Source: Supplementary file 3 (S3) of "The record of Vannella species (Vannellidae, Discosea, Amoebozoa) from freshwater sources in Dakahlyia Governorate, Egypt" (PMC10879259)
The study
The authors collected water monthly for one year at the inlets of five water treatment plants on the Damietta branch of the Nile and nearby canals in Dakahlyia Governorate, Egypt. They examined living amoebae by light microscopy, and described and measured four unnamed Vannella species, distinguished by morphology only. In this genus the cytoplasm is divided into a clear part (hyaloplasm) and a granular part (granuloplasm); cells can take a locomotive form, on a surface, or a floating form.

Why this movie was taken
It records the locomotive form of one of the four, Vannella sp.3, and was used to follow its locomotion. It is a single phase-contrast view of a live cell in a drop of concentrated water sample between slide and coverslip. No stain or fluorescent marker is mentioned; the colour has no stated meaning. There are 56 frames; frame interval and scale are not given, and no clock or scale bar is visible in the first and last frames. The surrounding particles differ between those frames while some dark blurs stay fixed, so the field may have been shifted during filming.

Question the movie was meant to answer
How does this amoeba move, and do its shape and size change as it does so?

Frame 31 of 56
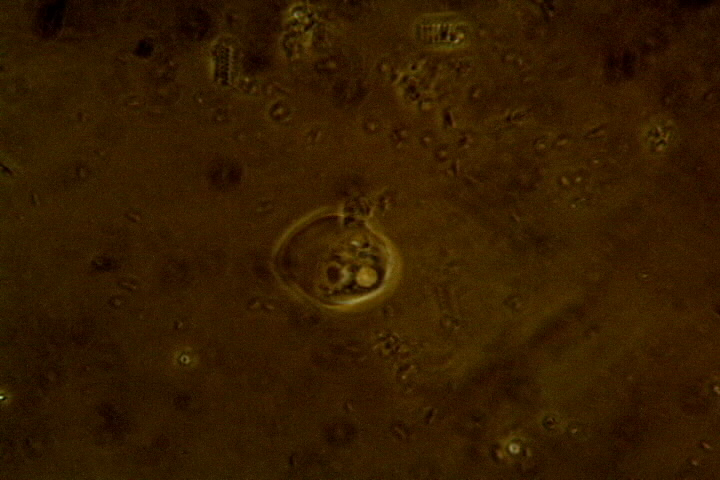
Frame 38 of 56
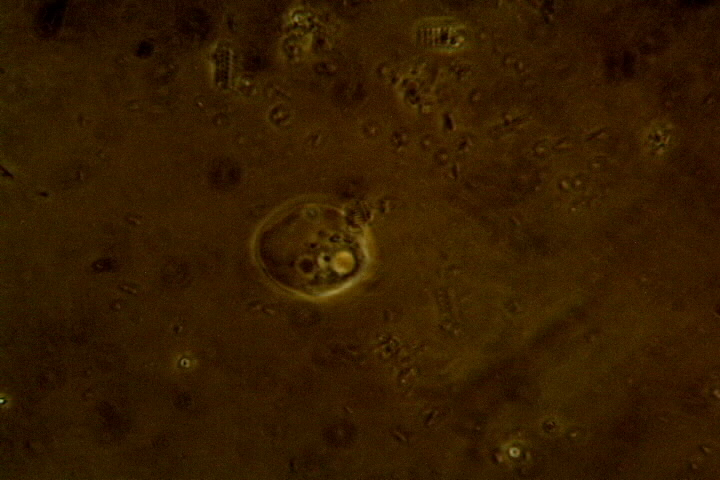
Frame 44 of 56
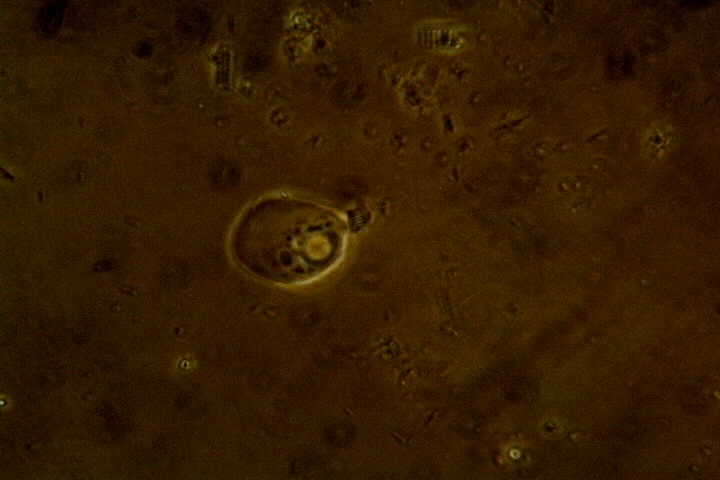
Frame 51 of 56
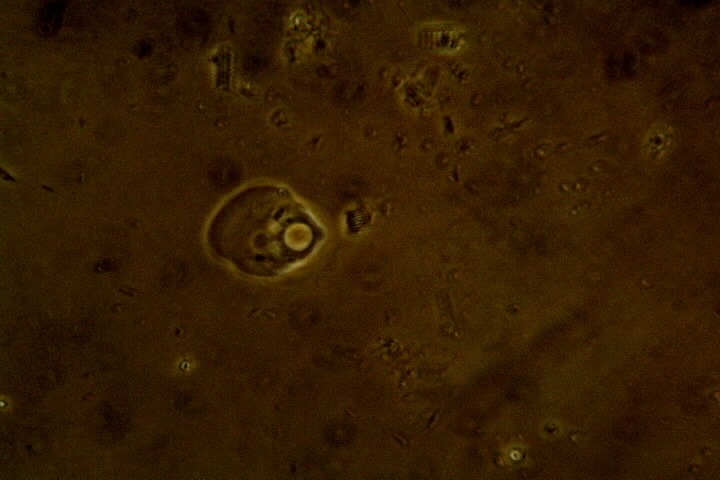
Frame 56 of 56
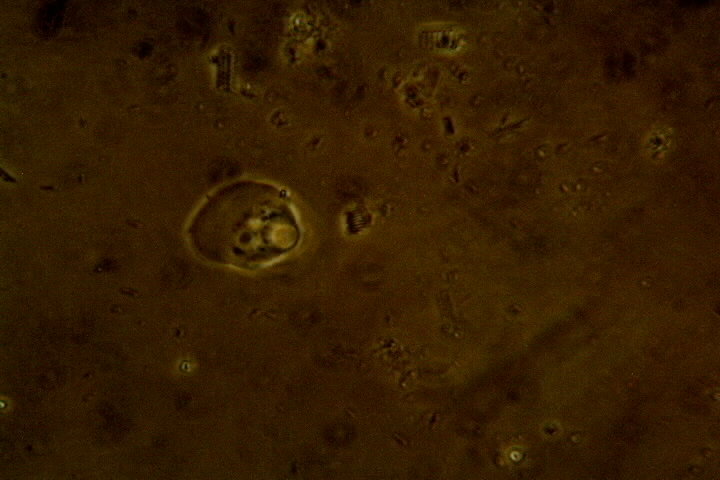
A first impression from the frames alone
A small body outruns the cell, reaches the rim, then stops on the substrate while the cell passes it. Frames show: the body is blurred at 34-38 and moves obliquely forward faster than the cell. It sharpens and slows as it reaches the flank rim (40-44), then stays almost fixed relative to the rod packet while the cell glides past (46-56). The change from faster than the cell, to rim, to stationary matches a particle carried on a forward-moving upper surface over a stationary underside. Inference: the upper membrane may roll forward, as has been proposed for some flattened amoebae. The body first appears close to the rod packet, so it may be a bacterium or debris picked up there. The main alternative is a vesicle that crosses the clear zone and is expelled at the margin. Only one particle was followed and its height is unknown.

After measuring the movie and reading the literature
Particle rides over amoeba like a tank tread
In two gliding amoebae, a speck on the clear zone travelled forward faster than the cell, reached the cell's edge, then stayed almost fixed to the ground while the cell glided past, as if the cell's surface moves like a tank tread; this has already been described for the genus.

What is untested comes first: the height of the body, and the membrane itself. No bead, z-stack or membrane dye exists for these films, so surface flow is inferred. The motion is measured.

As this Vannella glides, a small round body crosses its clear front region. After subtracting stage drift, I compared the body with the contractile vacuole. It moves at 2.2 times the cell's speed in frames 31-34, 1.4 times in 34-39, and equals it at the flank rim in 39-44. In 46-56 it is almost still (ratio 0.22) while the front advances 38 px. Both speeds come from the same frames, so uneven timing cannot create this change. Two corrections: the body is traceable to about frame 31, at the edge of the granuloplasm and some 18 px from the packet; and it goes to the side, never reaching the front.

The body is a faint ring until frame 38 and sharp from 39, while substrate sharpness is constant. Its own optical position changed, consistent with a descent; later brightness changes do not give height.

One of three other films repeats it. In Vannella sp.4 a paired particle on the clear zone outruns the vacuole (ratio about 2.1 over exposures 1-14), protrudes at the front edge, then moves about 5 px while the vacuole moves about 31. So 2 of 2 followed particles, in two cells of two species, behave alike. S1 and S2 offered no usable particle.

Evidence against: in S4 two other specks at or ahead of the front are pushed forward by the margin, and one stays fixed. Pushing may therefore add to the movement at the rim, though not to the overtaking inside the outline. The S3 body starts beside the granuloplasm, so a vesicle expelled at the margin remains its main rival.

The best explanation, about 75%, is a particle stuck to a surface that moves forward on top, turns down at the margin and is stationary beneath, like a tank tread.

The source paper does not mention it; its Figs 8a, 8c, 9b and 9d show unlabelled particles on the clear zone or rim. Nor is it new for the genus. PMC9986612 summarises Komnick et al. 1973: a dorsal marker on Vannella moves forward, shifts underneath at the front and stays there until the rear arrives. I could not open that primary source. Dictyostelium differs: its dorsal beads stay still relative to the substratum. What may be added is the speed ratio and, in one cell, turn-over at the side. This is a sound example of a known behaviour.

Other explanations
1. Internal vesicle or food remnant crossing the hyaloplasm and expelled at the margin (S3). For: starts beside granuloplasm with vesicle-like spots in frames 30-33; no inside/outside label. Against: compact and nearly fixed to the substrate for ten frames after reaching the rim; the S4 counterpart protrudes yet had ridden forward. About 14%.
2. External particle pushed by the advancing margin. For: two S4 specks are pushed ahead; ratio 0.96 at the S3 rim would fit pushing. Against: both followed particles outran the cell while still well inside the outline, where the margin cannot push them. As a full explanation about 4%; as a contributor at the rim, likely.
3. Loose or swimming bacterium passing over and settling. For: bacteria are abundant. Against: speed changes coincide with the rim, and it repeats in S4. About 5%.
4. Drift, focus or splice artefact. Drift subtracted, substrate sharpness constant, path continuous. About 2%.
Pick-up from the rod packet is neither shown nor excluded.

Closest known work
Nearest opened: PMC9986612. Its Introduction summarises Komnick et al. 1973 (a review, not opened, so second-hand): in Vannella a dorsally attached marker moves with the cell, shifts to the ventral side at the anterior end and remains there until it reaches the posterior end, suggesting caterpillar-like rotation. Same: genus, sequence, conclusion. Differs: unnamed species, turn-over at the side in S3, and speed ratios; the return to the dorsal side was not seen here. What is left as new is at most those ratios and the side route, in 2 particles.
PMC5636814 (opened): defines caterpillar versus fountain flow; in Dictyostelium, dorsal beads and bleached zones do not move relative to the substratum, unlike here.
PMC11673790 (opened): Vannella hyaline area and Arp2/3; nothing on surface particles in the passages read.
PMC3770602 and PMC12849310: search abstracts only, other amoebae.

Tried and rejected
Automatic vacuole tracking failed in several frames and was redone in constrained windows. A lower-left template locked onto fixed dust and was dropped. The body's bright or dark core was rejected as a height gauge: it is bright on the halo (44-50) and dark inside the outline (51-56). Pick-up from the packet was not supported. A single S4 substrate patch matched poorly from frame 36 (0.53-0.80); it was replaced by 37-40 tiles far from the cell, giving drift of 2 px or less. The S4 front edge was not tracked numerically. Eight literature searches gave no primary Vannella surface-marker paper.

